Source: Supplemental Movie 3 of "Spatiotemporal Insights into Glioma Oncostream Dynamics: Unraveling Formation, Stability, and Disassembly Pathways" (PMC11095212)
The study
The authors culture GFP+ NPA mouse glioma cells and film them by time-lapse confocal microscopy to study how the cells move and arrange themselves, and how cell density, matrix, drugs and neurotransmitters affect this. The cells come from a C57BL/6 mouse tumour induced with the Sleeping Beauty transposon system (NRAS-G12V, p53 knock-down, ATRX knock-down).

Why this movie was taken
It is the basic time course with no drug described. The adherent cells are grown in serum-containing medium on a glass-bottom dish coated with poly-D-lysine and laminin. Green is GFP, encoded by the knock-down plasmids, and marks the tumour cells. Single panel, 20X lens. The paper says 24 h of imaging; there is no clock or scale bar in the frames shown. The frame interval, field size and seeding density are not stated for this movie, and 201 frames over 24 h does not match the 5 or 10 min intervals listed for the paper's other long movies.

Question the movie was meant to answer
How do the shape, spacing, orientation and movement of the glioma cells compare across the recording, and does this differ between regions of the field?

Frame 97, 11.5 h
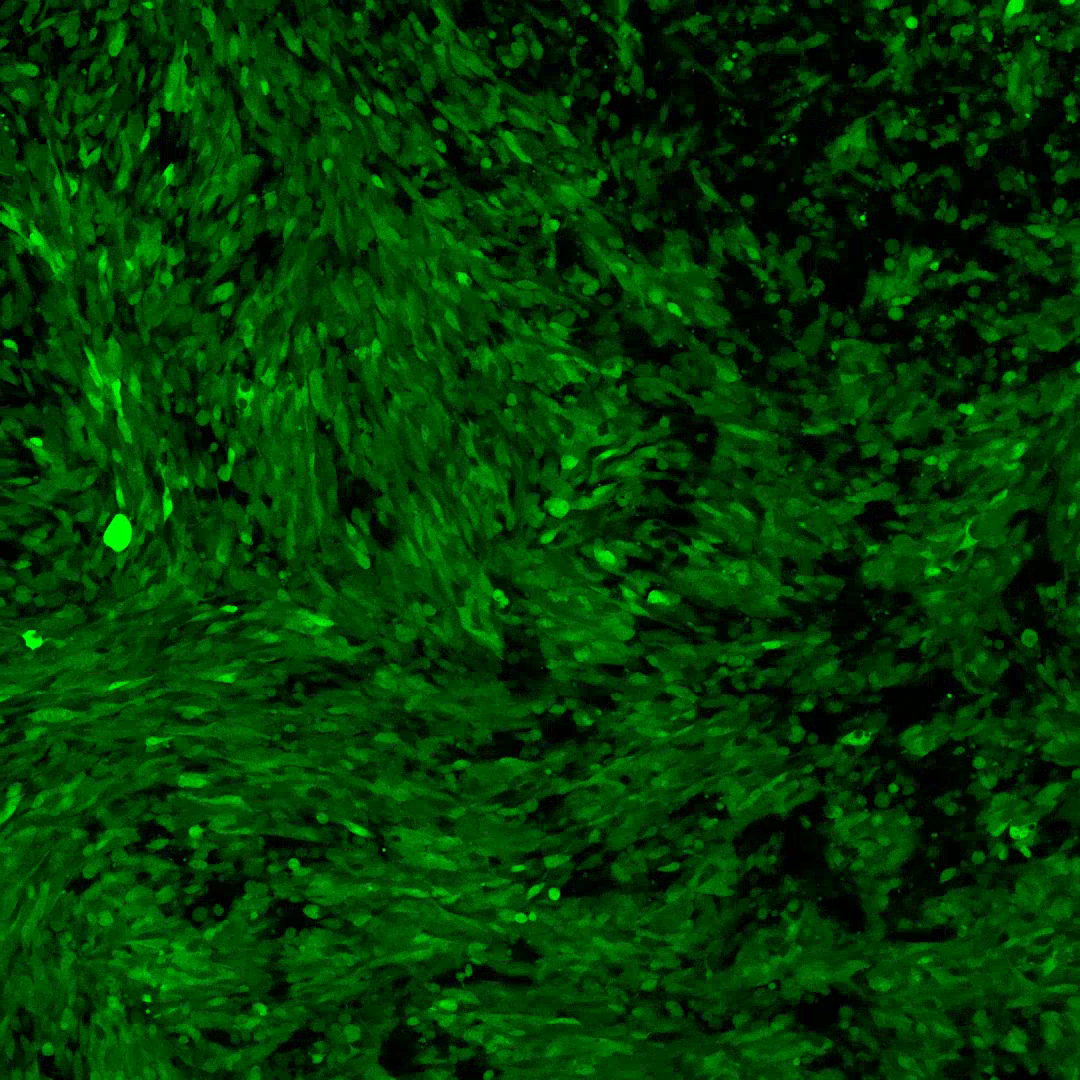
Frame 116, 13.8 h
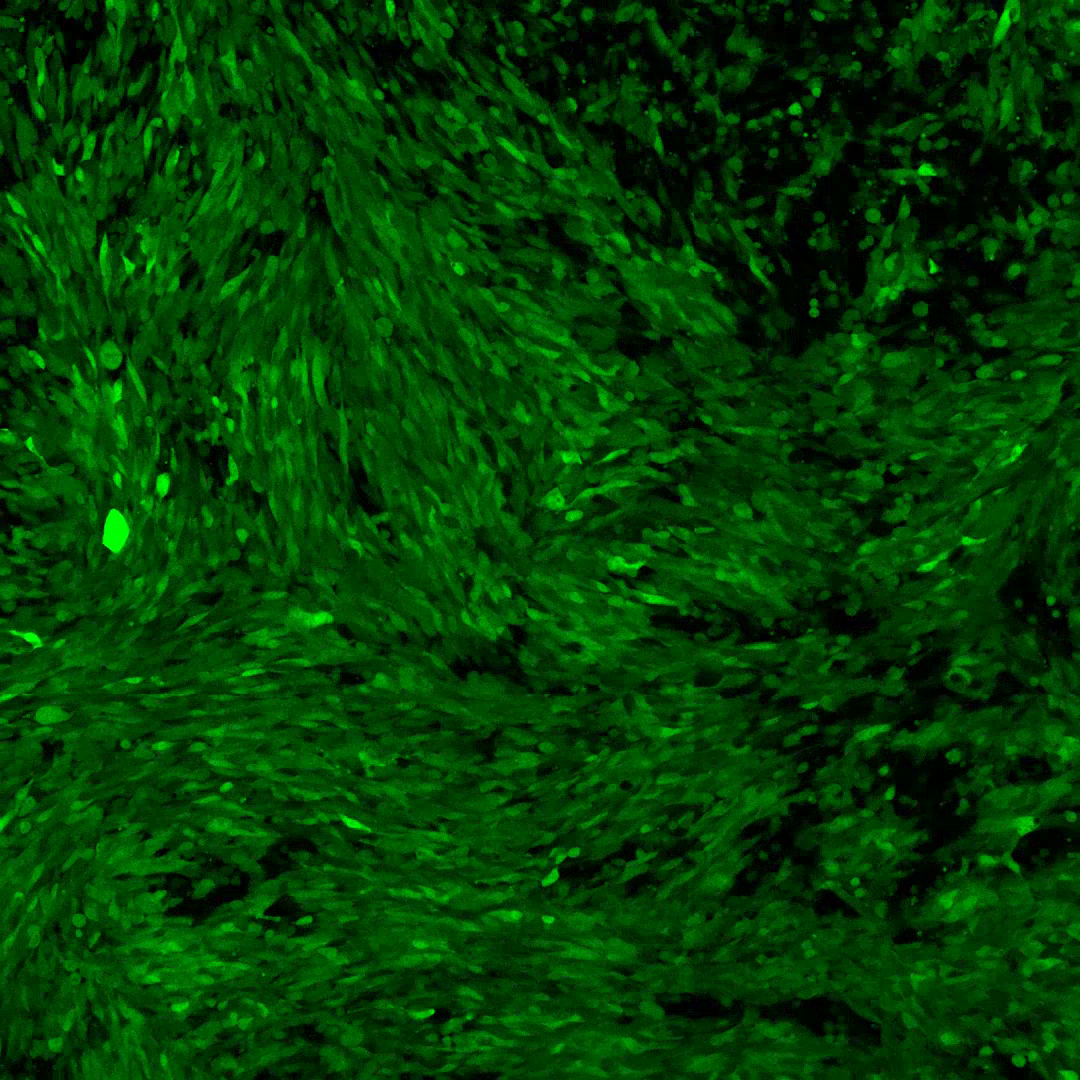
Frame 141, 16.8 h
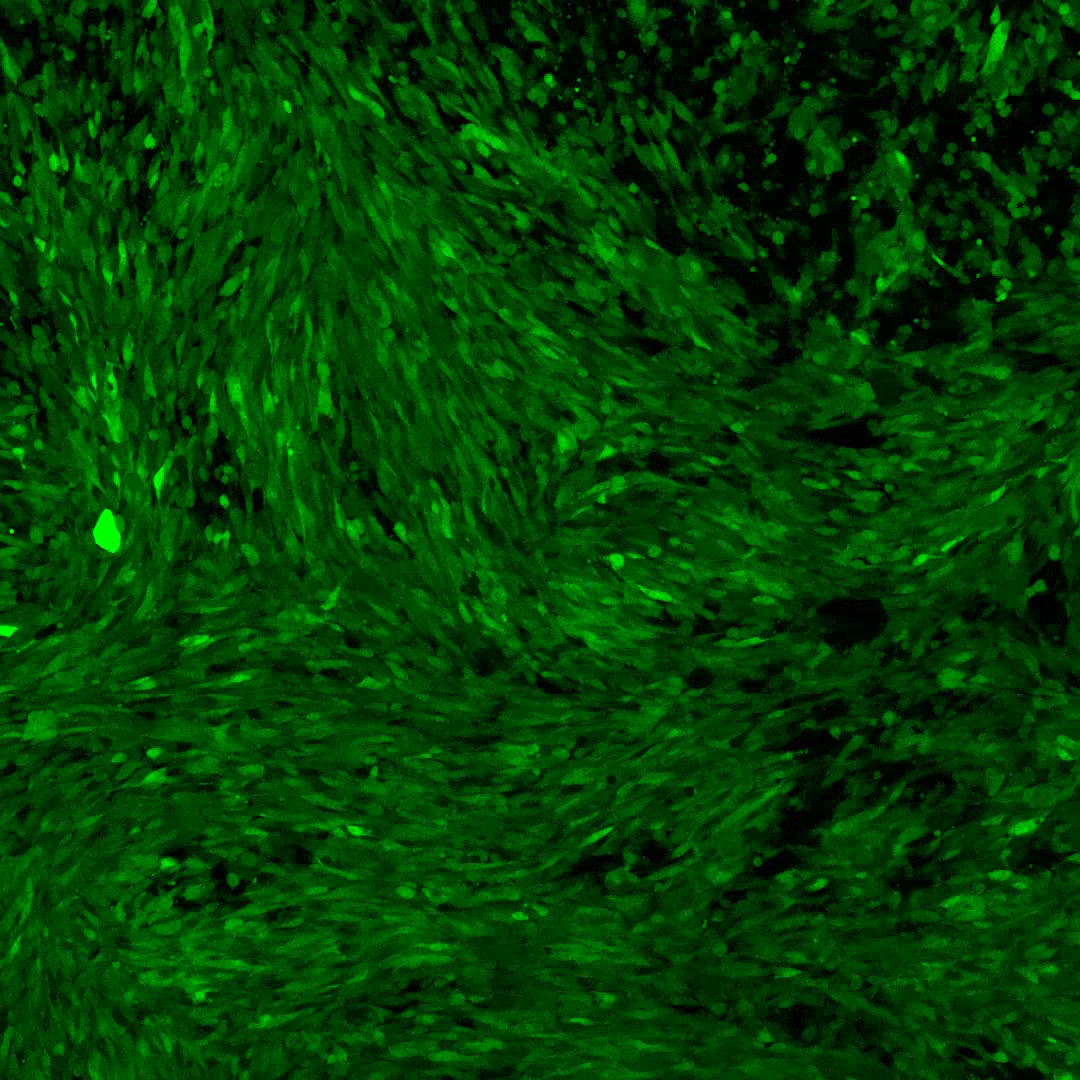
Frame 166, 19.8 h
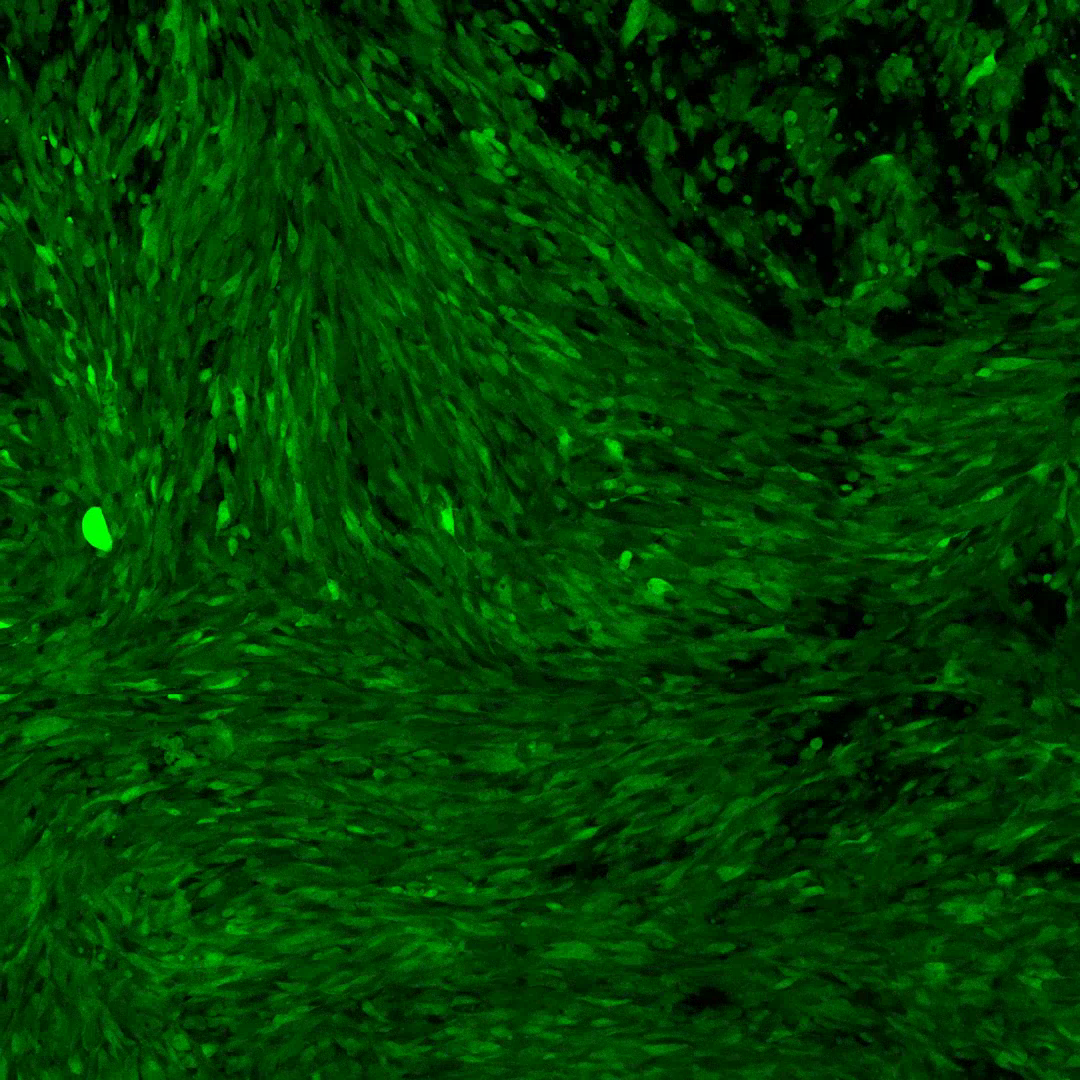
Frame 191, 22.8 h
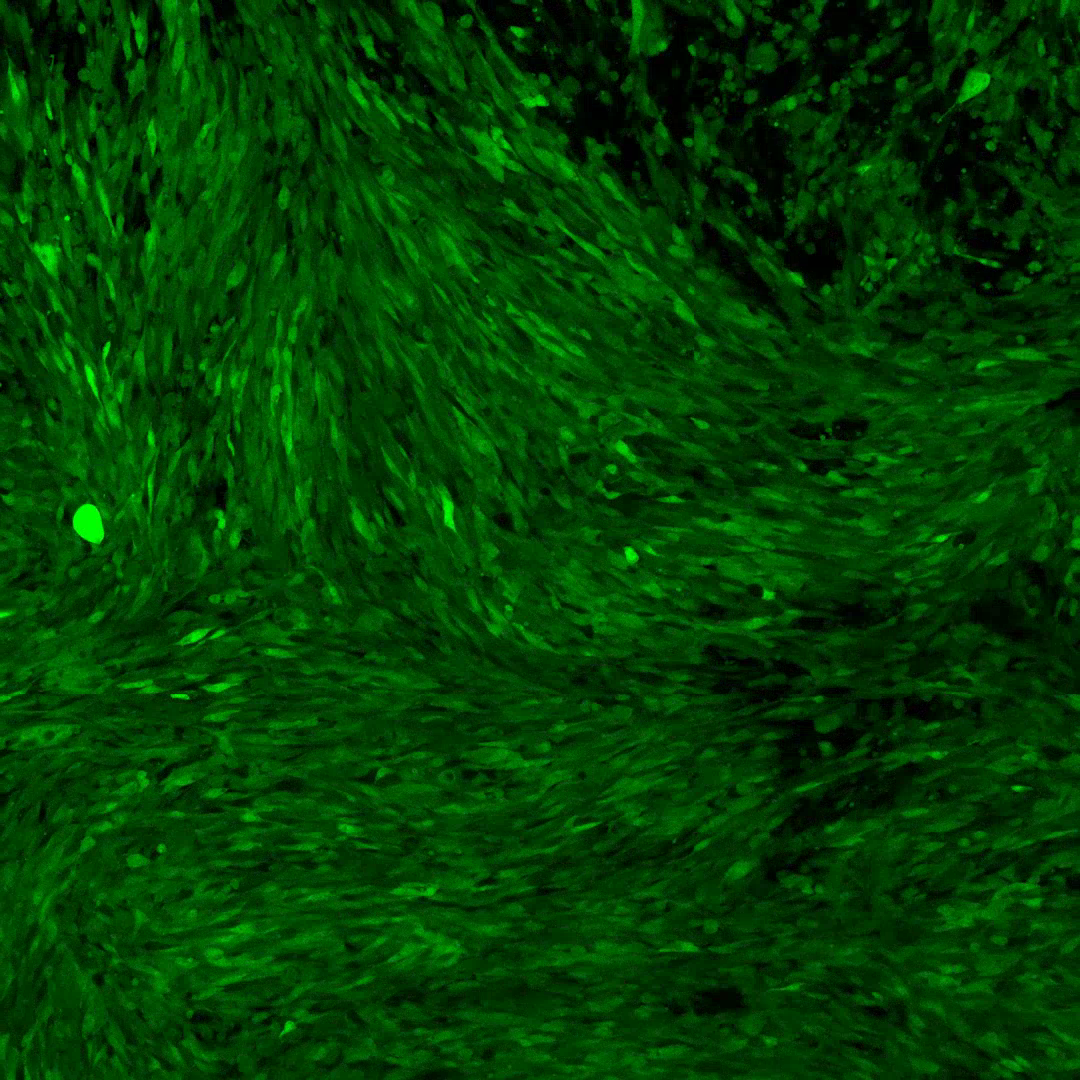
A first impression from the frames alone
A three-armed orientation defect forms where the steep domain splits over the shallow band. Seen: the steep cells above bend toward one side on the left and the other on the right, while the cells below arch beneath them. This leaves a small triangular zone where no single axis fits, and it stays in nearly the same place from about 11.5 h to the end. Cells in that zone look shorter and rounder than their neighbours, even late. The notes describe a chevron and domain axes but not this topology. Established: layers of elongated cells behave like active nematics, and trefoil (-1/2) defects are expected; in some cultures, such as neural progenitors, cells leave trefoil cores and gather at comet-shaped ones. Inference: the rounder core cells may be kept from elongating by conflicting neighbours, so the defect could locally set cell state. The winding number was judged by eye.

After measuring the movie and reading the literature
Three-way cell-alignment fault persists from early filming
In one film of brain-tumour cells there is a genuine three-armed fault where differently aligned cell streams meet; it was already there in the first hours of filming and stayed put, and its slightly rounder cells are no rounder than those in other poorly aligned spots.

In this film glioma cells on laminin settle into an aligned layer. The first reader saw a place where steep cells splay left and right over an arched shallow band, called it a three-armed defect formed at 11.5 h, and proposed that it keeps its cells round.

Two parts of that fail. The defect does not form at 11.5 h: in 7 of 8 averaged windows before then the cell direction already turns by minus half a turn at all radii from 60 to 120 px, from frames 13-24 on. Frames 1-12 are ambiguous, and 0 of 150 random sites stay -1/2 across all windows. Single frames are noisier: only 8 or 9 of 12 before frame 97 show it. And the defect is not shown to set cell shape. Core cells are rounder than the surrounding ring (1.86, 18 outlines, against 2.42, 60 outlines; p=0.010 pooled, no single frame significant), but not rounder than cells of equal alignment away from defects: 1.86 against 1.50 here, 2.26 against 2.04 at -1/2 and 2.14 against 2.05 at +1/2 cores in Movie 2. Roundness goes with weak local order wherever it is (correlation 0.67), though the order measure uses the same pixels as shape.

The topology itself holds. After 11.5 h the winding is -1/2 in 14 of 14 frames at all radii, against 6% of random loops, and the point wanders by 18 px across and 4 px vertically in 27 of 27 sampled frames. Drift, saturation and seams do not explain it. The core filled late and is 5-11% dimmer than four other regions, but its cells move at ordinary speed with no detectable outflow.

The early presence should not be generalised. Of the six final charges only this one is matched in 8 of 8 early windows; the rest are matched in 6, 3, 3, 3 and 1. In Movie 2, early orientation barely predicts the end (0.26). Low-density and laminin-free movies never align.

The source paper boxes the three domains as zones A, B and C and finds streams in all of them already at 0-6 h; its standard workflow incubates cells 18 h before filming. It does not analyse the junction. A 2025 preprint reports -1/2 and +1/2 defects in 2D glioma cultures that annihilate or remain stable, with more apoptosis and fewer nuclei at -1/2 cores. The defect is real and of a known kind. What keeps it in place, and whether division or death differ there, is untested and needs many fields with nuclear and death labels.

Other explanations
1) The defect locally keeps cells from elongating (first reader). For: rounder than the ring (1.86, n=18 v 2.42, n=60). Against: not rounder than alignment-matched cells in main or Movie 2; +1/2 cores also rounder than their ring in Movie 2 (2.14 v 2.81); no fall with time. About 7%.
2) Late-filled gap contributes. For: dark 14.5% in frames 61-96, round cells beside a dark hole above the core. Against: the steep region was 10.6% dark and ended elongated. About 25%.
3) Newly formed at 11.5 h. Against: -1/2 at all radii in 7 of 8 earlier windows. About 3%.
4) Imaging artefact. Against: checks, two smoothing scales, several radii. Under 3%.
5) Segmentation bias: only bright, separable cells are measured. Cannot be excluded without nuclear or membrane labels; could inflate or hide rounding.

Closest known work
PMC12247727 (opened; 2025 preprint building on the oncostream work): 2D glioma cultures form +1/2 and -1/2 defects over 36-48 h; density of defects falls as order rises; pairs annihilate or remain stable; -1/2 cores have about 30% more caspase signal and 11% fewer nuclei, +1/2 cores 7% fewer (45 and 52 defects, 3 movies). Same: stable -1/2 defects in 2D glioma. Differs: no aspect ratio at cores in the main text read; its supplement was not available. New here: only that one such site can be traced back to frames 13-24 of this film, and the alignment-matched shape comparison.
PMC10372565 (opened in passages): fibroblasts on ridges forcing +1 and -1 defects; lower density at -1 without broad migration; low-aspect-ratio cells deviate more from alignment in simulation; cells at +1 centres can be isotropic. Differs: imposed integer defects, other cell type.
PMC10019763 (abstract only): myoblast nematic with self-propelled +1/2 defects. PMC7719137 (abstract only): fibroblast swirl patterns.

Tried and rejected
Birth at 11.5 h. Defect-specific rounding: fails the alignment-matched control in main and Movie 2. Sign-specific rounding. General inheritance of defects: fails, 5 of 6 final charges here are not steady early, and Movie 2 agreement is 0.26. Outflow from the core or arrested cells. Seam or drift. The first winding script returned nothing, rerun as a check. Not testable here: division, death and nuclear density at the core (no labels); many fields.

